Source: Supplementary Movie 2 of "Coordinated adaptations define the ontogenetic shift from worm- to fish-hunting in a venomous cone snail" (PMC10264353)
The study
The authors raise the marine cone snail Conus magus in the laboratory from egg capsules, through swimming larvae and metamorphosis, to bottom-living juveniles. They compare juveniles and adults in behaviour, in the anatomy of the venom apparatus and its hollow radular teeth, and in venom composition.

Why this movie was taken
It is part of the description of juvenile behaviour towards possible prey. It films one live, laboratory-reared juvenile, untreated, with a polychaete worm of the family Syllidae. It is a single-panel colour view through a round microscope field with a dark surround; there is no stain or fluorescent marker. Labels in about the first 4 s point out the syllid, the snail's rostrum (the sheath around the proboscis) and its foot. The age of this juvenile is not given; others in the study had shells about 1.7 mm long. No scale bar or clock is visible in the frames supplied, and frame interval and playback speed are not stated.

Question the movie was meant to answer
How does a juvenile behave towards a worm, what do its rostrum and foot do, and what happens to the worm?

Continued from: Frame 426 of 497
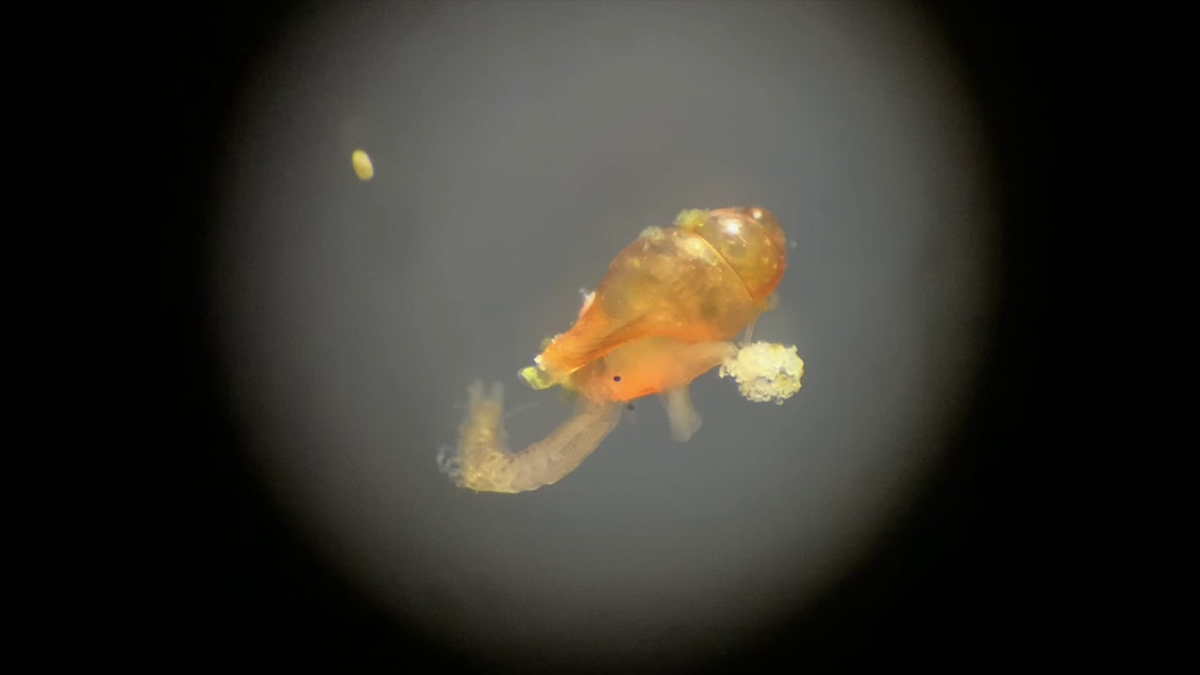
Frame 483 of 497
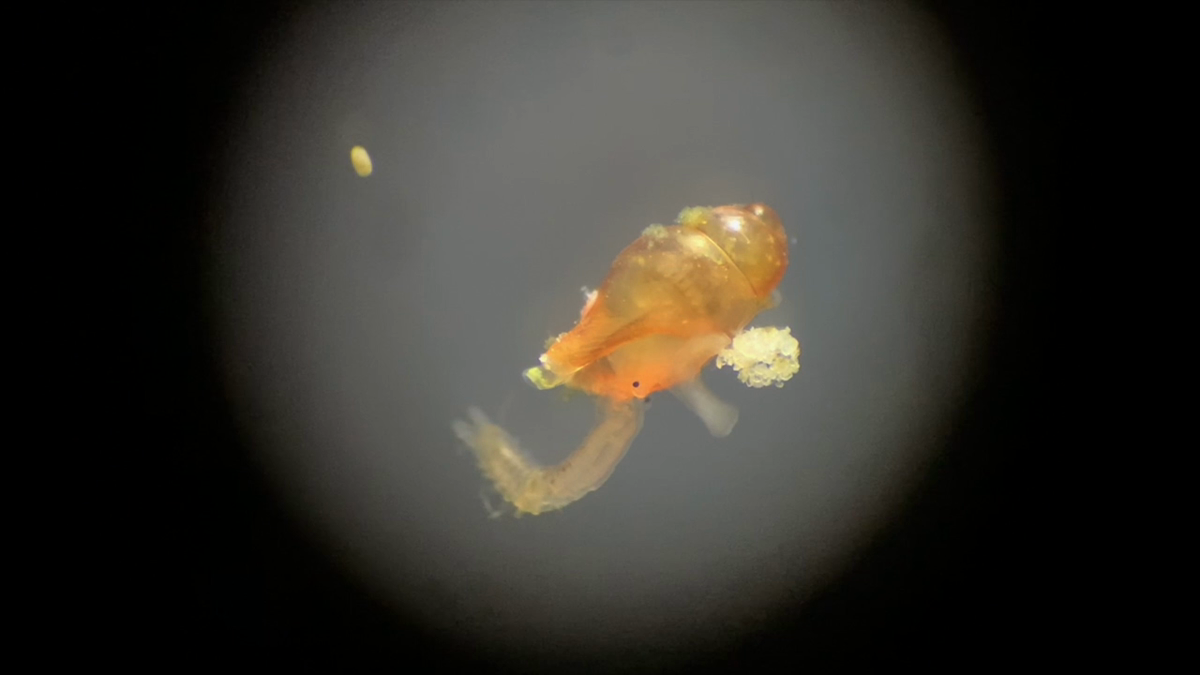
The juvenile turns and rolls its head within the shell opening and carries the gripped worm with it. The near eye slides away from the siphon, the second eye draws closer to it in view, and the worm's held half follows into an angle about 16 degrees steeper. Prey and head moving together while the shell stays almost still strengthens the case for a firm rostrum grip. Columellar and head muscles probably drive the turn.

The worm also changes shape: its free half swings outward by about 40 degrees, more than its held half, so the bend opens, more obviously in the second half of the interval. Slackening muscle on the inside of the bend or a weak active stretch could do this, as could drag or tilt while the head turns; paralysis stays undecided.

Markings on the worm near the bend come about a tenth closer to the snail's eye, and the snail's opaque head tissue now covers more of the clear base of the rostrum. This could be the first drawing-in of the prey. However, the worm's own ribbed organ seems to shorten in view as well, so tilt of the held half and rolling of the head over its base explain it at least as well.

The foot lobe lengthens and swings back from the prey, moving with the head turn. That fits postural adjustment better than prey handling.

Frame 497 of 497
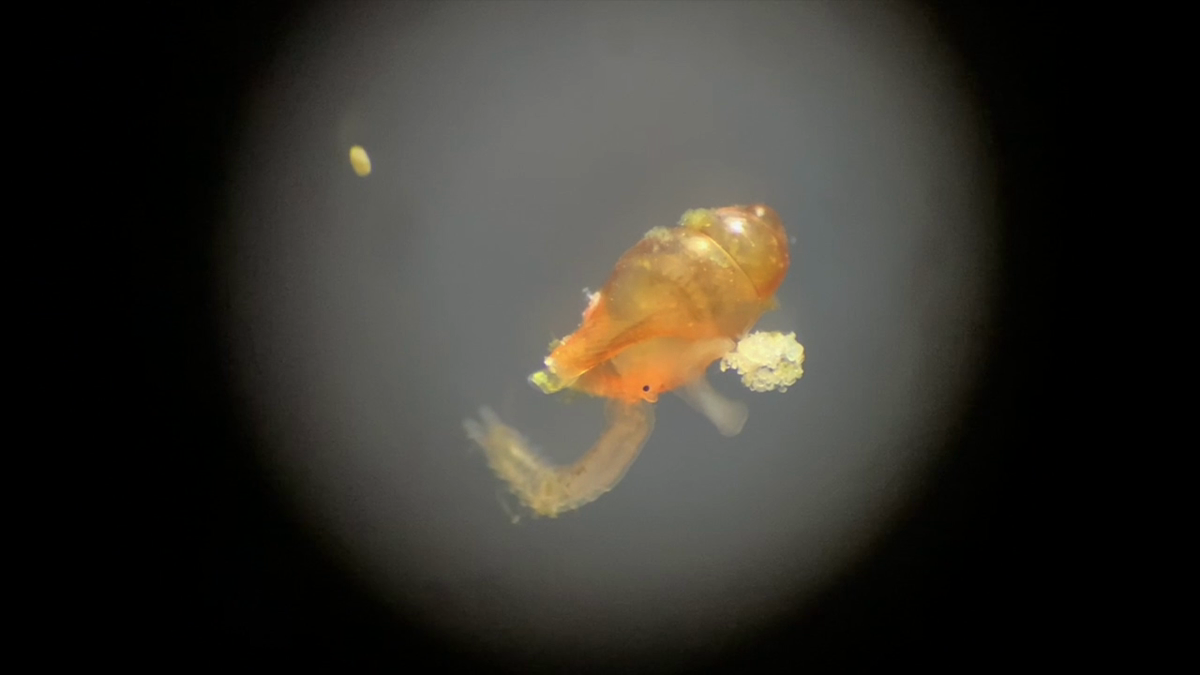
The juvenile ends the clip still gripping the syllid, with most of the visible prey carried almost rigidly as its head continues the slow turn. The near eye, held region and free end shift together, while the far eye slips from view behind the near eye's tentacle, so the head is rolling as well as turning. The shell now pivots by just under a degree, so body and foot muscles may contribute as well as those of the head. The foot moves with the body and never touches the prey.

The worm's bend barely changes, and there are no contraction waves or struggle, consistent with paralysis but not proof of it.

The region nearest the head is smooth and clear-rimmed, whereas low scalloped lobes and side appendages fringe the prey around the bend and beyond it. The smooth region could be rostrum stretched over an already partly engulfed prey. It could equally be a rolled worm whose side appendages now face toward or away from the viewer. The clear rim ends at a small step short of the bend, but that step has not moved along the worm in this interval, so it does not show a lip advancing. The clip therefore supports sustained prey handling, without showing the sting, visible advance of swallowing, or complete ingestion.

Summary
The juvenile *Conus magus* already has the syllid at its mouth in frame 1, so search and any sting lie before the clip. The clip lasts about 17 s in playback, judging by labels that run for 4 s; the real interval is not stated. In cone snails generally, venom disables prey and the stretchable rostrum then engulfs it. Here the rostrum keeps hold throughout. Up to frame 216 the worm's bend opens in view and its free tip turns away in depth. From 216 to 319 the snail's head turns and rolls, and the held half of the worm swings down with it by about 40 degrees. The worm's free part then comes back into view and curls toward the siphon (319–364), and swings away (364–426), while the head does not roll. From 426 to 497 the head rolls again and carries the prey with it.

The foot lobe swings forward, back and partway forward again, then back with the head, without clearly touching the prey; the rear of the body stretches out from the shell between 319 and about 411. Up to frame 341 the worm's gut loop stays within a few per cent of the same distance from the snail's far eye, so no swallowing is measurable. The clip ends with the free part still outside.

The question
The movie answers partly. The juvenile accepts and retains a worm: its rostrum holds the prey from frame 1 to 497. Attachment is shown best by the two bouts (216–319, 426–497) in which the snail's eyes close up in view and the held half turns with them. A short end of the worm is probably already inside the rostrum, judging from the clear rim beyond its last bristle bundles at 121. Further engulfment is unproven: the side appendages that line the held half at 121 later vanish, but the worm is rolling, and no lip can be followed. From 426 to 483 the held part comes about a tenth closer to the eye, which tilt explains as well as swallowing does. The foot stays a free, mobile lobe, more probably probing or adjusting posture than pushing prey. The worm never struggles, which fits envenomation, yet its bending at 319–426 leaves paralysis undecided. Approach, sting and complete swallowing are not shown, and some worm-eating cone snails have been seen trying to swallow worms without a sting (PMC10892987).

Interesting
1. The syllid was probably taken head first. A band of fine cross-ribs lies along its held half (frames 121, 216), with about six ribs between neighbouring long side appendages, too fine for body segments. In syllids a muscular proventricle of striated fibres follows the pharynx, with the ventricle and two caeca behind it (PMC5050598); the looped gut just beyond the ribs fits that order, and the free tip's two blunt projections could be tail cirri. Confidence is moderate, because the projections could also be head appendages. Higher-magnification filming, or dissecting interrupted meals, would test it.

2. The syllid bends locally both ways late in the clip (319–426), while its held half keeps its angle and the snail's head is not rolling. Some muscle may escape or outlast the venom, or the worm may not have been stung. Confidence is low to moderate, because water flow, elasticity or turning in depth could contribute. Prodding the free end, recording muscle activity and comparing freshly killed worms held the same way would help.

3. A pale filament behind the shell sweeps repeatedly between the apex side and the foot side, shortening and lengthening from a fixed base, already in frames 1–128 and again at 227–341. It is probably a living animal settled on the snail; confidence is moderate. Close imaging and DNA barcoding could identify it, and cleaned shells would show whether it matters.

